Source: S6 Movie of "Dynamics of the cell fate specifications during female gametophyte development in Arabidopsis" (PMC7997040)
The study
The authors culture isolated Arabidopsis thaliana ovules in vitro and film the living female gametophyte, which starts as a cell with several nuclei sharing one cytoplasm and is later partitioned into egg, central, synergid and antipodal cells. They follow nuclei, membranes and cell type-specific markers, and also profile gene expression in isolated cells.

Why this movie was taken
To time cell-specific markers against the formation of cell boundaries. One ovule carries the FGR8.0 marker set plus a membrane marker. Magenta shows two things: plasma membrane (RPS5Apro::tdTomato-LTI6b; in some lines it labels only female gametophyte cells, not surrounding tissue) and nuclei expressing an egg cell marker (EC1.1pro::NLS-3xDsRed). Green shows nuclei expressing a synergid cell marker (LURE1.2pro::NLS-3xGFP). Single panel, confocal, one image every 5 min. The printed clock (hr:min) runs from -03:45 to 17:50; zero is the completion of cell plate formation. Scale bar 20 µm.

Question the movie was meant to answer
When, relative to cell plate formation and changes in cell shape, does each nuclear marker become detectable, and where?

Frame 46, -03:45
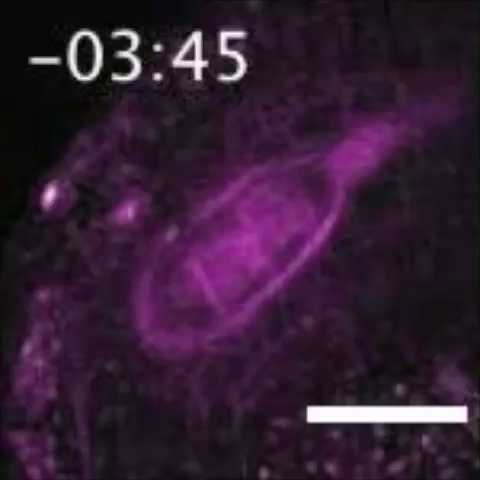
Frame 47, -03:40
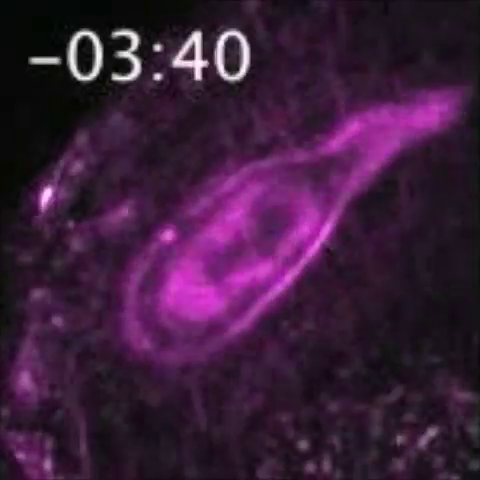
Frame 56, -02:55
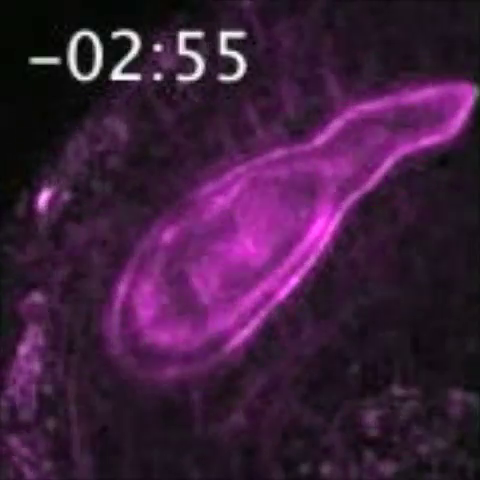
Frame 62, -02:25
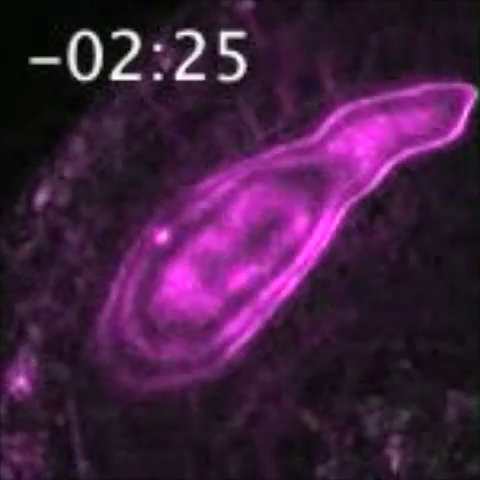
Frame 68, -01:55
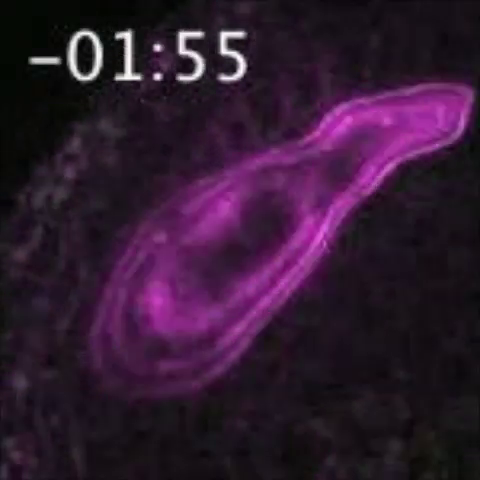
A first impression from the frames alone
A long-lived LTI6b spot sits where the micropylar cell plate will later be anchored. Seen: a compact LTI6b-positive spot stays on one flank of the undivided sac. It is clear from about -02:50 and apparently present in earlier frames. The plate streak starts at or within about 1-2 µm of it at about -01:30, and that end stays fixed while the other advances. The same region later becomes the egg cell's attachment corner. Known: female gametophyte cellularization follows syncytial divisions and is not thought to use a preprophase band, so a cortical site marked over an hour before the plate would be unexpected. Inference: the spot could be a premarked attachment site, a membrane reservoir or a wall ingrowth. It could also be an unrelated punctum or maternal debris that happens to lie there.

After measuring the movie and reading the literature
Bright spot precedes one plate end, cause untested
In one filmed plant embryo sac (1 of 1 in this movie) a small bright membrane spot sits for about two hours where a new cell boundary later begins in the flattened image, but no such spot was detected in the one other film that could be checked, and its depth and cause are unknown.

The egg, synergids and central cell of Arabidopsis are cut out of a shared cytoplasm by plates formed after the third nuclear division. The first reader saw a bright membrane spot lying beforehand where the micropylar plate would start. The tests that would show a marked site, depth from z-stacks, replication across many ovules and ablation, cannot be run here. The one replication possible was negative, 0 of 1.

The spot itself is real. It was found in 27 of 27 frames before the plate, barely above background in frames 50-52 and clearly from frame 54. The plate appears at frame 73 touching it, and plate tip and spot agree along the flank to about half a micrometre.

Other measurements do not fit a simple landmark. The plate's outermost tip lies 2-3 µm further out, on the outer outline, and the spot survives as a separate bump until about frame 95. Against this reading, the young plate's body is within about a micrometre of the spot's level, and a sheet seen in projection could meet the spot at another depth. The Methods describe maximum-intensity projection, so depth is undecided.

Similar bodies occur away from plate junctions. One sits on the opposite flank of this sac. In S2 another appears at the sac/maternal boundary as small neighbouring cells become compressed, making a crushed maternal remnant a concrete ordinary candidate. Both become clear only at or after plate onset, so they show that such puncta exist, not how common they are beforehand.

S2 is the only other opened movie showing this membrane before plates form. Its egg-side plate emerges between newly separated nuclei with no earlier spot detected at the junction. Synthetic spots show that this negative counts only from frame 274 on, since maternal label saturates earlier frames. The chalazal plate in S6 shows no persistent precursor either, in a region with bright cytoplasm.

The source paper already reports that the plate first appears on the side nearest the future polar and egg nuclei and extends across, so the fixed end needs no spot to explain it. Fig 2A shows no precursor and Fig 3C begins too late. The nearest other work opened, TAN1 recruitment without a preprophase band in maize, finds marking after the phragmoplast touches the cortex.

What is seen is one spot beside one plate in one projected ovule. That it is coincidental is my inference, and marking is untested rather than disproved.

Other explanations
A. Coincident punctum of sac origin (fold, paramural or multivesicular body): part of the 70%. Cannot be separated from B without a z-stack.
B. Maternal remnant above or below the sac: part of the 70%. For: the S2 example (1 body). Against: maternal label is weak in the S6 line, and the spot lies inside the projected outer outline, so it would have to be at another depth.
C. Geometrically favoured place, about 15%: a ledge or cytoplasm pocket near the upper micropylar nucleus could gather puncta and also be where the plate starts, with no causal marking. For: the plate starts on the side nearest the nuclei. Untested; nuclei are not labelled here.
D. Pre-marked attachment site or membrane reservoir, about 7%. For: lead of at least 95 min (clear from frame 54, plate at 73), along-flank match, contact with the young streak. Against: persists unconsumed, 0 of 1 in S2, 0 of 1 at the chalazal end.
E. Very early plate material, about 3%. Against: in S2 the plate appears about 10-20 min after mitotic figures, whereas this spot is there about 2 h earlier without extending.
F. Noise, hot pixel or compression, under 3%. Against: it moves, exceeds 1 µm and is found in 27 of 27 frames.

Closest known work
PMC7997040 (source, opened) is nearest: same plate start on the nuclear side and growth to the opposite side. Left as new: only the existence of the earlier spot in 1 ovule, not any function.
PMC3778002 (MYB64/MYB119, opened, keyword passages): third mitosis is accompanied by phragmoplast and cell plate formation; no premarked site in the matched passage.
PMC11234383 (TAN1 in maize, opened, keyword passages): TAN1 is recruited without a preprophase band at aberrant plate fusion sites, trailing the phragmoplast after cortical contact and rarely ahead of it (2 of 53). Same theme, opposite timing, other protein, tissue and species.
PMC9072379, PMC12516131, PMC4410512: seen in search results only, not opened; division-site marking elsewhere in plants.
Classic immunofluorescence work on the embryo sac cytoskeleton is recalled only and was not tested.

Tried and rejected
Noise: rejected. Spot extending into the plate: not what is seen, the bump stays separate, though saturation hides detail at contact. Coincidence with the outermost plate tip: rejected, 2-3 µm offset; contact with the young plate body is not rejected. Maternal wall landing on the spot in S6: averaged images are masked by sac glare, undecided. Precursor in S2: ridge-bump score 4-14 in frames 244-319 against 21-22 at frames 320-324 when the junction is visible. Synthetic spots gave 10-12 at frames 244-250 and 17-18 at 268, no better than or close to background, and 21-39 from 274 on, so the negative counts only from frame 274 (about 3.5 h of clock earlier is not covered). Its S2 scale bar was not measured, so S2 distances are not given in µm. Sac perimeter from thresholding (184 µm) was discarded because internal edges were counted. Detector tracks on clock text were ignored. S3 starts with plates present.

